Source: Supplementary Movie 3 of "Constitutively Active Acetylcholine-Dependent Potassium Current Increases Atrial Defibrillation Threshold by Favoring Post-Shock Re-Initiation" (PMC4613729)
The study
The authors grow confluent monolayers of neonatal rat atrial cardiomyocytes on 15-mm round coverslips as a 2D model of atrial fibrillation. They induce reentrant spiral waves by burst pacing, then apply biphasic electric shocks (about 25-100 V) from two parallel platinum electrodes, and test how the acetylcholine-dependent potassium current influences defibrillation.

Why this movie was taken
It is one of three examples of a culture with reentrant activity filmed before, during and after a shock. Electrical activity is recorded by optical mapping with the voltage-sensitive dye di-4-ANEPPS. After a title card, two views of the same culture are shown side by side: left, optical signal intensity (blue low, through green and yellow, to red high); right, phase of the activation cycle (colour scale from -π to π). A phase singularity is a point surrounded by all phase colours; reentrant waves turn around it. The clock at lower left is in ms and reads 600 ms in the last frame. The culture appears to be an untreated control, but this is not stated for the movie. Shock voltage, shock time and scale are not given.

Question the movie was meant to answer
How do the activation waves and the phase pattern, including any phase singularities, behave before, during and after the shock?

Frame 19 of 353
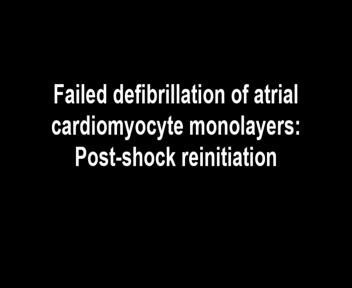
The system is a confluent sheet of neonatal rat atrial cardiomyocytes, excitable cells coupled by gap junctions. When one cell fires, sodium current depolarises it and local current brings its neighbours to threshold, so activation spreads as a wave. Potassium currents then repolarise each cell, and a refractory tail normally stops the wave from turning back. If burst pacing breaks a wave, its free end can curl around a phase singularity and keep re-exciting tissue that has just recovered, a 2D stand-in for fibrillation. Di-4-ANEPPS in the membranes reports voltage, and the phase map shows where each region is in its cycle.

The shock tests whether an imposed field can end this reentry. In other cardiac preparations, a field depolarises some regions and hyperpolarises others, which can close the excitable gap and remove singularities, or leave uneven recovery in which new ones form. Acetylcholine-dependent potassium current matters because it shortens action potentials and so favours reentry.

No cells are visible yet, so their electrical state cannot be read. The title card gives the authors' classification, failed defibrillation by post-shock reinitiation, which implies that reentry stops or is disrupted and then starts anew; the maps must show whether it does.

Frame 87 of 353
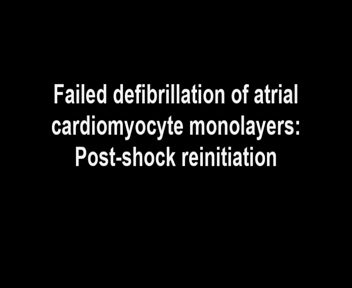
The monolayer is still out of view: the title card stays up throughout, so this interval says nothing about the cells' voltage, their phase or the shock. The unchanged card is not a quiet period in the culture, because no recording has begun and no biological time has passed.

The authors' label, post-shock reinitiation, therefore remains a claim to test. It would be supported if the singularities present before the shock vanish, the sheet passes through a spell without rotation, and new singularities then appear, perhaps at other sites. If a singularity instead persists through the shock, or only shifts, the original reentry would simply have survived. The first maps should establish the baseline: how many singularities the culture holds, and which way the waves turn around them.

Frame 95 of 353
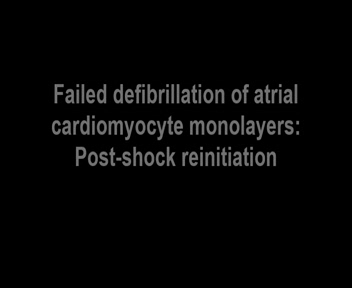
The monolayer is still not on view, so nothing can be read about its voltage, its waves or its response to the shock. Only the title fades over this interval; the dimming is an editing transition, not a loss of di-4-ANEPPS signal or cells falling electrically silent, and no recorded biological time has passed.

When the maps appear, the two views should be read together. Dye signal alone cannot separate a cell that is depolarising from one that is repolarising through the same voltage, whereas phase can, and that difference decides whether neighbouring tissue is about to fire or is still refractory. If reentry is running as the design intends, the sheet should hold at least one point where all phases meet, with an activation front turning around it into recovered cells. That remains an expectation, not yet an observation.

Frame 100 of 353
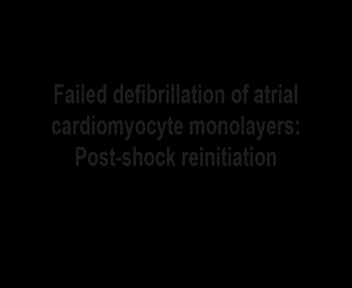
The cardiomyocyte sheet is still not on view, and the title has only faded further, so this interval adds nothing about the cells' voltage, their phase or their response to the shock.

One point will help in reading the maps. A lone rotor has to be anchored by the sheet's edge or balanced by another singularity of opposite rotation, because phase must stay continuous everywhere else. Singularities inside the culture therefore usually appear and vanish in counter-rotating pairs, or one at a time at the boundary. If the shock does clear reentry, the cells' phases should become compatible enough for those points to annihilate or leave; reinitiation would then need a fresh wavebreak, probably where a post-shock front meets cells that are still refractory. None of this has been seen yet.

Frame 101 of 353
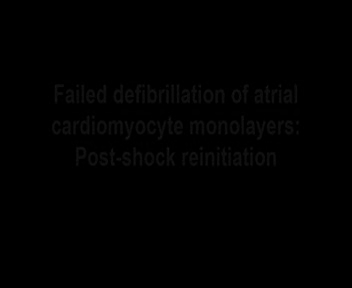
The cardiomyocyte sheet is still out of view, and the only change is that the title card is almost fully faded, so this single step carries no information about the cells' voltage, their phase or the shock. No recorded biological time has passed.

The question for the first maps stays the same: whether the culture already holds one or more phase singularities with waves turning around them. When the shock comes, its timing should be judged from the dye signal of the whole sheet. A field pulse acts on all the cells almost at once, whereas a propagating wave reaches neighbours in sequence through gap junctions, so a near-simultaneous jump in voltage or phase would probably mark the shock rather than ordinary conduction. That is a reading rule, not something seen here.

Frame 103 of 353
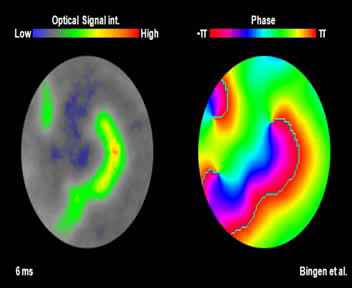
At 6 ms on the movie's clock, the culture is already in reentry with more than one rotor, so it gives the baseline the earlier notes were waiting for. Cardiomyocytes along a curved front are depolarised: a high-signal band hooks from mid-sheet toward the lower edge, and its free upper end coincides with a point where all phases meet. Two more such points lie near the left edge. The upper one has its own short depolarised band; the lower one has little matching dye signal, so it is less certain.

If phase advances with time, the long front is invading the near-complete-cycle cells on its convex side, leaving recovering, low-signal cells behind. Its tip would then turn counterclockwise and both left-edge points clockwise; one frame cannot confirm this. The unequal count is possible because the edge can end phase lines. Neighbouring regions sit at very different phases, so a shock would probably meet both excitable and refractory cells.

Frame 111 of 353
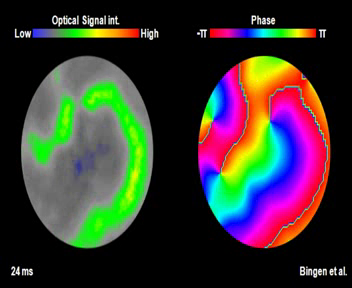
All three rotors keep turning, and the directions suggested earlier now hold: the central one runs counterclockwise and both left-edge ones clockwise. Over 18 ms the central front makes roughly a quarter turn, its tip curling up and back over its singularity while its outer arm sweeps toward the opposite edge. That suggests a cycle of roughly 70 ms. The singularities barely move, so these rotors are near-stationary for now.

Between 18 and 24 ms the two left-edge fronts meet and reconnect: the upper singularity's front now ends at the nearby edge, while the lower one's runs to the top of the sheet. The depolarised band reaching close to the lower singularity makes it a more convincing rotor than before. The joined front is approaching the central tip through cells late in their cycle, probably recovered enough to fire; refractory cells behind each front should stop the waves when they meet.

Activation passes sequentially between neighbours, with no sheet-wide jump, so no shock is evident yet.

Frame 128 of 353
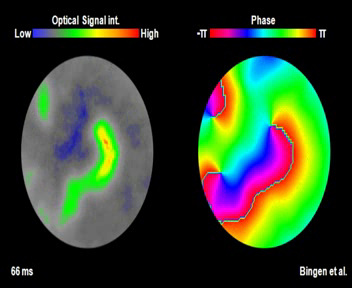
The three rotors complete most of another cycle, and the central and lower-left ones now work as a counter-rotating pair. Between 24 and 30 ms the joined left front meets the central front, and the two reconnect instead of passing through each other, as expected if refractory cells lie behind each. The outer remnant runs to the top of the sheet and dies out there by 54 ms, having no more cells to excite.

The inner segment links the two singularities and conducts between their cores. Its depolarised band is strongest at 30–36 ms, but at 54–60 ms it is interrupted between a bright mid-sheet segment and a fainter patch nearer the lower-left edge, perhaps because those cells are less recovered. The phase line stays unbroken, so the wave probably survives, and by 66 ms the band is whole and fans out into recovered tissue. Its lower-left end has met the edge and split, one part curling around the lower singularity.

The central front turns about two thirds of a circle in 42 ms, which gives a cycle of about 65 ms. The singularities stay nearly stationary, with no sheet-wide jump suggesting a shock.

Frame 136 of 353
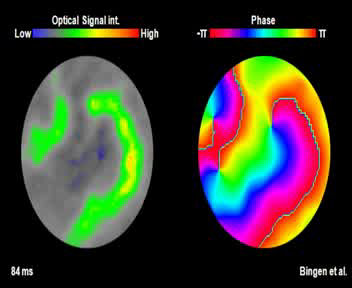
The three rotors now repeat their earlier sequence, so this looks like ordered, sustained reentry rather than wandering wavelets. Each core stays nearly in place and keeps its direction. The central front swings about another quarter turn in 18 ms, its tip curling over the core while its outer arm sweeps toward the far edge and its lower end slides along the sheet's border.

Between 78 and 84 ms the two left-side fronts meet and reconnect again, one leaving the upper core for the nearby edge and the other running from the lower core to the top of the sheet. The same exchange happened at 18–24 ms, slightly further advanced by 24 ms than it is at 84 ms, so the cycle is a little over 60 ms; the pace at which phase advances across the sheet gives about 66 ms. The faint depolarised band near the lower core suggests weak local excitation, but conduction there survives.

The joined front now faces mid-sheet cells late in their cycle, and will probably meet the central tip as before. Activation is still sequential, with no sign of a shock.

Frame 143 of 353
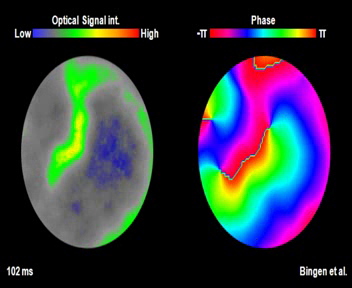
The central and lower-left rotors exchange fronts again, which keeps the reentry self-sustaining. Between 90 and 96 ms the joined left front meets the central tip. The inner segment once more links the two cores, and the outer remnant shrinks to a small patch of unexcited cells at the top of the sheet by 102 ms. The same exchange came at 24–30 ms, so a cycle is about 60–66 ms.

Near the meeting point the dye signal briefly peaks at 96 ms. Cells there are probably driven from both sides and lose less current to resting neighbours, giving a larger depolarisation. Toward the lower core the band is nearly pinched at 96 ms but continuous at 102 ms, so conduction survives its weak stretch.

The central front's outer arm dies out at the far edge, while a growing low-signal region behind it marks repolarised cells, the next tissue for the inner wave. The upper-left core persists in phase but has almost no dye signal. All three cores hold their places; no shock is evident.

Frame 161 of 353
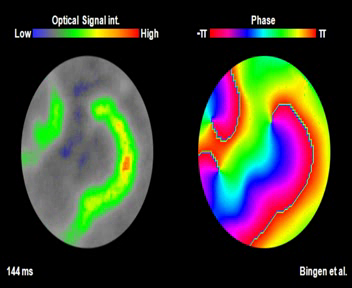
The reentry completes most of another turn with the same three cores, and its weakest link shows more clearly. The inner wave between the central and lower-left cores nearly fails: by 120 ms its depolarised band has separated into a bright central segment and a faint patch nearer the edge. A thin bridge returns at 126 ms, and by 138 ms one broad arc sweeps into recovered cells. The phase line stays unbroken and no new singularities appear, so activation probably crossed the gap as a small depolarisation. The band was also interrupted here at 54 ms, 66 ms earlier, so these cells may repeatedly be caught incompletely recovered, or be poorly coupled.

At the edge, the lower-left end splits again, and part curls around its core. By 144 ms it faces the growing upper-left front across late-phase cells, but the two have not joined. This resembles 78 ms, supporting a cycle near 66 ms. Activation remains sequential, so there is still no evident shock.

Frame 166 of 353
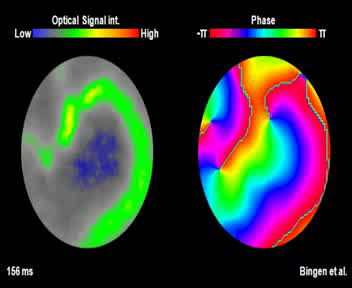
The culture reaches the same exchange point for a third time, so the three-rotor pattern looks locked in. Between 144 and 150 ms the two left-side fronts join across late-phase cells and reconnect: the upper core's wave ends at the nearby edge, while the lower core's wave runs to the top of the sheet. Earlier exchanges at 18–24 and 78–84 ms put the cycle at 60–66 ms.

By 156 ms the joined front and the central tip almost touch in dye signal, but phase still separates them by a strip of cells about to fire. The facing ends are brightest, probably because each wave already feeds current into that strip. Nearer the lower core the depolarised band has a gap, though phase is continuous, suggesting weak excitation again.

The central wave's outer arm reaches the far edge first near its upper end, leaving a thin rim to activate. Behind it, a growing low-signal region marks repolarised cells recovering for the next pass. There is still no sign of a shock.

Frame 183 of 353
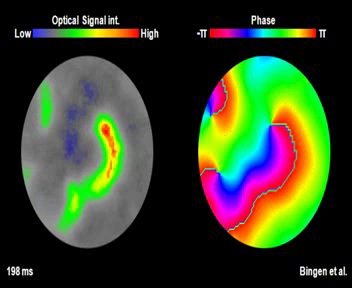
The culture completes a third near-identical turn, pinning the cycle at about 66 ms (roughly 15 Hz). Between 156 and 162 ms the joined left front fuses with the central tip, as it did near 24–30 and 90–96 ms. The inner segment again links the central and lower-left cores, while the outer remnant runs out of excitable cells at the top of the sheet by 180 ms.

The inner wave's depolarised band breaks again at 186 ms, 66 ms after the gap at 120 ms, then is whole by 198 ms. The phase line stays continuous but is indented there, so activation lags its neighbours. A fixed patch of slow conduction, from poor coupling or incomplete recovery, is therefore a better guess than random failure. Front curvature alone would not predict weakness at an inward bend.

By 198 ms the lower-left end has split at the edge, and the upper-left core has launched a new small front. The three cores hold, with still no sign of a shock.

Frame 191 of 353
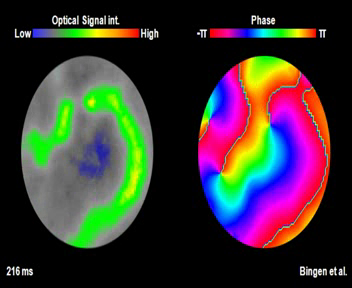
The culture makes its fourth front exchange on schedule, so the three rotors still set the rhythm. Between 210 and 216 ms the waves from the two left-side cores join across late-phase cells, leaving a short front from the upper core to the nearby edge and a long one from the lower core to the top of the sheet. The same swap came at 144–150 ms, exactly 66 ms earlier.

The central wave is intact again past its weak patch: the thin bridge at 198 ms widens by 204 ms. Its outer arm then first touches the far edge near its upper end, leaving a rim of unexcited cells. The band dims by 216 ms, though the front keeps advancing. Behind it, low-signal cells gather mid-sheet, probably the most repolarised.

Only a strip of cells about to fire separates the joined front from the central tip, so they should fuse next. Activation is still sequential, with no evident shock.

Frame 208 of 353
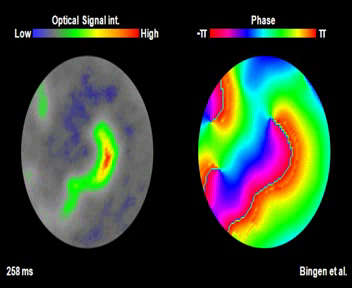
The central and lower-left rotors send a fourth shared wave between their cores, so the reentry still works as a figure of eight with a common pathway. The joined left front fuses with the central tip by 222 ms. The inner segment then turns into the pathway while the outer remnant dies out at the top of the sheet by about 240 ms.

The wave is strong on entry, peaking at 228–234 ms, and still whole at 240 ms. At 246–252 ms its depolarised band breaks once more between the mid-sheet segment and a fading patch near the lower-left edge; by 258 ms it is bright and whole again, with its phase line continuous throughout. This is the fourth break at the same place and stage of the cycle, each about 66 ms after the last, so a fixed weak spot fits better than chance. Poor coupling or slow recovery there are both still guesses.

A small phase irregularity at the upper far edge drives no wave and fades, so it is probably low-signal noise, not a fourth rotor. The three cores hold, with no evident shock.

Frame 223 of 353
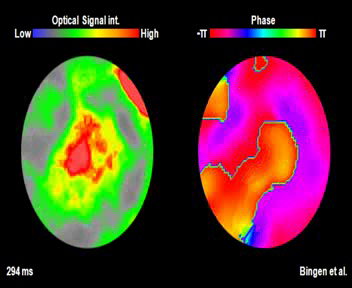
The shock has almost certainly arrived: between 288 and 294 ms the depolarised share of the sheet jumps from about a third to three quarters, whereas a rotor front here advances only about a twentieth of the sheet's width in 6 ms, so gap-junction conduction cannot explain it. In the dye signal the reentry runs on time until 282 ms, with the left-side fronts joined and nearing the central tip. By 288 ms they touch, a strong spot appears at the upper far edge, away from any core, and the mid-sheet cells have already lost their low signal, probably the first effect of the field. Six milliseconds later those cells, the most repolarised at 282 ms, respond most strongly, while recently activated cells near the far edge respond less. The field probably fired them ahead of the wave, closing most of the excitable gap, although dye signal alone cannot separate a fired action potential from polarisation imposed by the field, or shock artefact.

The central and lower-left cores are no longer identifiable at 294 ms, and most phases cluster near the cycle boundary. Where a phase line reaches the lower edge, several phases crowd together, possibly a singularity. From about 264 ms, though, the phase map shows sharp steps behind the fronts that have no dye counterpart, so phase is unreliable here. This shows disruption, not yet termination.

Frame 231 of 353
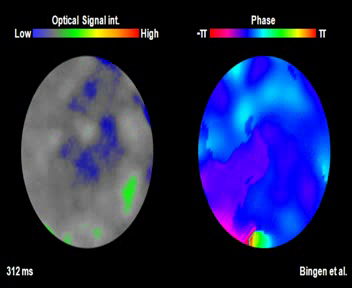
Nearly the whole sheet falls quiet together, so the shock has silenced the original three-rotor pattern, at least for the moment. Mid-sheet cells stay bright at 300 ms, but the depolarised share of the sheet drops from about 70% then to a fifth at 306 ms and a few per cent at 312 ms, leaving only small spots near the edges. Most sites stay high for about 12 ms, much as in an ordinary wave in these maps (about 14 ms). That is compatible with the field having fired them, but does not rule out direct polarisation or artefact. Action potentials in such cultures last about 39 ms during reentry (PMC4917258), so the early fall of the displayed signal need not mean full repolarisation.

Most cells now share a narrow phase range, advancing together, with the lower-left region lagging. Cells so synchronised cannot easily re-excite one another. The exception is the lower edge, where all phases still converge on one point with the counterclockwise sense. None of the three old cores is left, and this point lies more than half a sheet from the central one, too far for its front to have carried it in the time. It has only weak dye spots beside it and may be a phase artefact, but it could also seed new reentry.

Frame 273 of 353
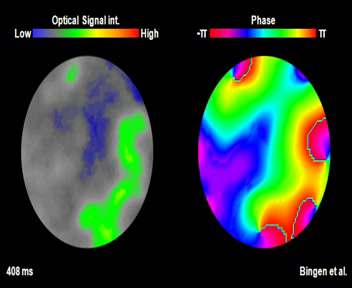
Reentry starts up again from the sheet's margins, so the shock did not defibrillate. For about 30 ms most cells stay at low signal, but the lower edge is never silent: a small depolarised spot creeps along the rim from 318 to 342 ms, then breaks out into the sheet at 348–354 ms. Its singularity persists in every phase map, and its front completes a full counterclockwise turn.

New singularities join it close to the rim: a counterclockwise one at the far edge from about 330 ms, and clockwise ones at the upper left from about 342 ms and the lower far edge from about 354 ms. Phase makes at least one full turn around each by 408 ms. The far-edge pair works like a small figure of eight, its two fronts joining at 366 ms and sending an arm back to the rim between them. Breakthrough from the rim is not excluded, since part of each circuit may lie out of view.

The fronts from the lower edge, far edge and upper left fuse by 378 ms, sweep into the late-phase cells on the left and die out there. A second set follows by 408 ms, about 54 ms later and so faster than the old 66 ms cycle.

The shock probably left uneven recovery near the rim, letting creeping activity pivot into excitable neighbours. Full quiescence is not shown, so a link to the old reentry cannot be excluded.

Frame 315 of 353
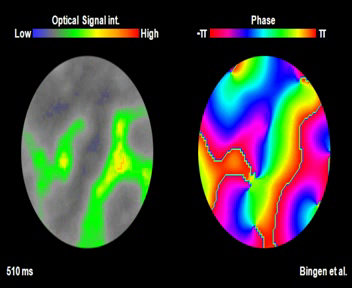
The culture has settled into new, faster reentry, which then breaks up locally instead of dying out. The lower-edge core stays close to the rim and its front makes nearly two more counterclockwise turns; the far-edge, lower-far-edge and upper-left cores also keep turning, with the cycle now 50–54 ms against 66 ms before the shock. Each time, fronts from the lower and far edges fuse, cross mid-sheet and collide with the upper-left wave.

The second pass is weaker. At 474–480 ms the depolarised band splits between mid-sheet and the lower-left arm, and the phase line breaks with it, leaving a singularity at each free end, counterclockwise on the mid-sheet side and clockwise on the lower-left side. The two ends draw together and at 510 ms lie close to each other, where the next front is arriving. Phase turns only about half a circle around each, so they are not proven rotors. The faster rate probably left these cells too little recovery, perhaps near the earlier weak patch.

A further clockwise singularity appears near the upper far edge from about 486 ms, with little dye signal, so its meaning is less certain.

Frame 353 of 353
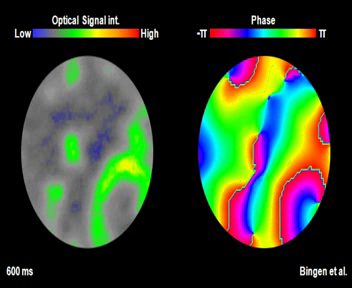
The reentry is still running about 300 ms after the probable shock, so the culture has not defibrillated. The lower-edge rotor and the far-edge and lower-far-edge cores keep turning about every 50 ms, and their fronts fuse again by 558 ms. The mid-sheet break of 510 ms is only transient: its two singularities close together and are gone by 528 ms, as the arriving front rejoins the phase line across it.

A new break appears higher in the sheet at 540 ms, with a counter-rotating singularity at each end, and widens by 558 ms. The next wave reaches it intact in dye signal at 570 ms, but by 588 ms it has shrunk to separate spots, with a further gap and pair of singularities in the phase line. At 600 ms late-phase cells still lie unexcited beside recently activated ones, suggesting local conduction block, probably from incomplete recovery at this rate. Phase turns about once around each point of the pair over 54–60 ms, so they may be short-lived rotors, but one turn is too little to show that they drive anything.

The sequence supports renewed reentry after a shock-imposed disruption. The three old cores vanished and the new ones sit elsewhere, near the rim. Because the lower-edge singularity was present from the shock onward, no fully singularity-free interval was seen.

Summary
The monolayer is an excitable sheet: each atrial cardiomyocyte fires, brings its gap-junction-coupled neighbours to threshold, then becomes refractory. A wave with a free end can therefore keep circling into recovered cells. From 6 to about 282 ms, three nearly stationary rotors did this, one central (counterclockwise) and two near one edge (clockwise). Their fronts met and reconnected every cycle of 66 ms, and the central rotor shared a pathway with one edge rotor. At 288–294 ms the depolarised share of the sheet jumped from a third to three quarters, almost certainly the shock, and by 312 ms most cells were at low signal and nearly in phase. Depolarised cells crept along the lower rim, and by 348–360 ms fronts were leaving the margins. Four singularities close to the rim then turned repeatedly, every 50–54 ms. From about 474 ms, mid-sheet fronts broke locally, probably because cells had too little time to recover. Activity continued at 600 ms.

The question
The movie answers this largely. Before the shock, three singularities hold their places with waves turning around them (frames 103–208, 6–258 ms). During the probable shock, near-simultaneous depolarisation and then synchronised recovery remove all three (frames 223–231, 294–312 ms). Afterwards, faster waves come from new sites: two counterclockwise cores at the lower and far edges, two clockwise ones at the upper left and lower far edge, and transient pairs mid-sheet (frames 273–353, 408–600 ms). Defibrillation clearly failed. In the study's companion movies, successful defibrillation leaves no waves, and incomplete removal leaves the original core in place; this culture does neither, which fits reinitiation. One reservation remains: a lower-edge singularity is present from 294 ms on, so no singularity-free interval was seen. It lies over half a sheet from the old central core, about five times further than a front travels in 12 ms, so drift of that core is unlikely; but phase is unreliable across a shock.

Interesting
First, the shared wave between two cores broke in dye signal at the same place at about 54, 120, 186 and 246–252 ms, then recovered. This could be a fixed patch of poor coupling or slow recovery. The recurrence is clear, the cause a guess. Pacing from several directions, then staining connexins and non-myocytes there, would test it.

Second, activation sped up from 66 to 50–54 ms after the shock. New circuits may be shorter, or the shock may have shortened action potentials. The change is sure for this culture, the cause unknown. Repeated shocks, action potential duration measurements and shocks to paced, non-reentrant cultures would separate these.

Third, post-shock reentry arose at the margins, and at the lower edge it grew from activity creeping along the rim while the rest of the sheet was quiet. Edges may polarise most in the field, or cells there may differ. The location is clear, the mechanism uncertain. Rotating the electrodes should move field-driven sites but not sites fixed by tissue structure; mapping the rim faster and at higher resolution could distinguish tight edge reentry from repeated breakthrough.

